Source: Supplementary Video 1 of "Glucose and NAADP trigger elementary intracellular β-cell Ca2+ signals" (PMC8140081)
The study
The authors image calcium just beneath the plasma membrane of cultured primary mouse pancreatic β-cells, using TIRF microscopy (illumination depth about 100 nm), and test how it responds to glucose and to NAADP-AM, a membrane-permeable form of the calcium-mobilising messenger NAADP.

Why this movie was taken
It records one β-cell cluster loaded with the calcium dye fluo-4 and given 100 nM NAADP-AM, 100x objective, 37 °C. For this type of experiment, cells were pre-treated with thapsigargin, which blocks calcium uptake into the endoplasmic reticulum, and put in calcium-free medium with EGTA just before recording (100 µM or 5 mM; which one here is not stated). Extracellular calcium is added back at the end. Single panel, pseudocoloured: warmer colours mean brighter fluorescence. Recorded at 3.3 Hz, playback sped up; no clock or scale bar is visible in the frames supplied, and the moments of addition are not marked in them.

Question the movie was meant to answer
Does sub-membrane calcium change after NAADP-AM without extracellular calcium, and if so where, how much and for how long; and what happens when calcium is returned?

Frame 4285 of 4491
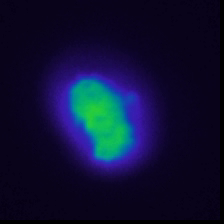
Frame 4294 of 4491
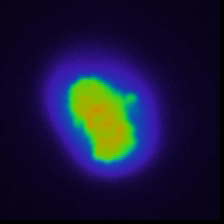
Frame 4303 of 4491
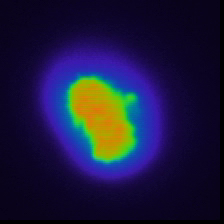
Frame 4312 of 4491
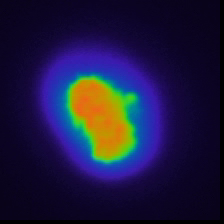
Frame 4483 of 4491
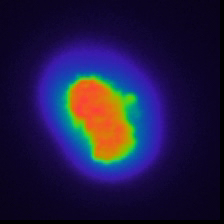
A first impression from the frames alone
The final rise starts in the attached footprint, while the knob and surrounding glow lag. At 4285 all three regions are clearly above the 4226 level, most of all the middle cell's interior, but the knob and the glow look almost unchanged. By 4294 both have risen strongly. If returning bath calcium simply entered wherever it arrived first, free edges and a protruding knob should respond at least as early as the confined attached membrane. The opposite order suggests that the first step is entry concentrated at the footprint (perhaps at reticulum-membrane junctions that the knob lacks), or a release event centred in the middle cell just before the main entry. The knob would then fill by diffusion from the cell body. The nonlinear display could exaggerate the lag.

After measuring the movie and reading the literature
Knob and lower glow briefly trail calcium rise
In one movie of one cluster of insulin-making cells, returning calcium brightens the attached cell surface and most of its surroundings within the same short sampling step, while a small knob and the lower part of the surrounding glow make a smaller first step and catch up by the next one; the colour display exaggerates this, and its cause is untested.

What cannot be tested comes first. There is one calcium re-addition, in one movie of one cluster, and I had every eighth file frame. The other movie has no visible global rise. There is no marker of calcium entry, no blocker and no raw intensity.

The cells had been kept without outside calcium. When it returns, nothing differs from baseline at frame 4281; at 4289 the attached footprint is up by 15.8 SD, the knob by 5.3, its neck by 13.7, and six of seven glow patches by 4.3 to 8.9. The bottom patch, at 2.1, is undecided. So eight of nine regions outside the footprint have started by the footprint's first raised kept frame.

The size of the first step does differ. The movie is pseudocoloured, so I recovered each pixel's position on the colour path and rescaled it using the colour bar in Fig. 2j, read by eye. The footprint had then completed 0.089 of its rise and five of seven glow patches 0.075-0.092, but the lower two only 0.051 and 0.024, and the knob 0.034. Tests that do not need the colour scale show that some lag is real. The knob is below matched rim pixels by 0.016 (SD 0.0016), lower than 80 of 80 overlapping rim patches, and ahead of matched pixels one step later. Glow pixels of equal colour rise 0.0152 above the cluster and 0.0064 below it, and are level at the next step. A prediction from the footprint's own earlier history puts five of seven glow patches too low, though it extrapolates. This counts against calling the lag a display effect, as I first did.

The middle cell leads pixels of near-equal starting colour: 0.562 against 0.506-0.536. The step resembles three of 18 earlier events closely, but it covers the whole footprint, as none of the 18 did. A coincident event remains possible.

I favour ordinary influx with small regional differences in speed, enlarged by the display (about 0.6). The trailing lower glow is not explained by light spread from the bottom cell, which does not trail; a deeper interior filling slightly later would fit, as would footprint entry. The data do not separate these.

The paper reports and plots the rise only as global influx and a viability check. The nearest opened study re-adds calcium after thapsigargin and compares near-channel with bulk signals over minutes. What is left here is a lag of less than one sampling step, seen once, of low interest until repeated with full-rate raw data.

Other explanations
Probabilities with the best explanation sum to 1.
1. A middle-cell release event coinciding with the start of influx: 0.2. For: the 4289 increment correlates 0.79-0.83 with earlier middle-cell events at 1073, 1441, 1809. Against: of 18 detected events only these 3 exceed 0.75 (7 correlate negatively), and the 4289 rise covers the whole footprint (5th percentile 0.041; at most 0.005 in the 18 events). No frame catches an isolated event before the rise.
2. Entry concentrated at the attached footprint at reticulum-membrane junctions, with knob and interior filling later: 0.1. For: knob deficit 80 of 80; 5 of 7 halo patches below the scale-free prediction. Against: most regions start in the same kept frame, the knob passes matched rim at the next one; no junction marker.
3. Wholly a display artefact: 0.1. For: 5 of 7 halo fractions equalise on rescaling. Against: matched-colour knob test and equal-colour halo sectors do not depend on the scale.
Frame blending was checked: comb lines exist at 4305, but comb amplitude in footprint and knob at 4289 resembles neighbours. Blending over a few file frames cannot be excluded and would blur, not reorder, onsets.

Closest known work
Nearest opened: PMC11234650 (passages). Same manoeuvre: thapsigargin in calcium-free solution, then re-addition raises both an Orai1-tethered sensor and a bulk cytosolic sensor; sustained near-membrane against bulk differences, also by TIRF. Differs: another cell type, tethered sensor, persistence rather than onset by region. Left as new here: only a less-than-one-kept-step order among regions of one beta-cell cluster, without mechanism.
PMC8140081 (opened, source): same rise, no regional timing.
PMC7817837 (opened, passages): calcium is higher in expanding blebs via STIM-Orai1; opposite in direction to a knob lacking entry, and not re-addition.
PMC2762904 (opened, passages): TIRF with epifluorescence method only.
PMC6060099 (abstract only): store-operated entry restricted to contact-site microdomains.
PMC6624746, PMC5743929 (abstracts only): beta-cell heterogeneity under glucose.

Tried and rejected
Colour-path distance as intensity: gives ring bands that follow brightness contours, so a colour-bar rescale was added; it is read by eye. Darker anchors: footprint 0.087, halos 0.022-0.079, knob 0.030; brighter anchors only partly printed: footprint 0.099, left halo 0.111, knob 0.035. My first conclusion, that the halo lag was mainly a display effect, was withdrawn after the scale-free tests. The post-2000 regression was rejected for unstable coefficients; it put 4 of 7 halo patches above prediction and 3 of 7 below. Comb splitting gave no extra time point. Eight literature searches found no regional onset map on re-addition.

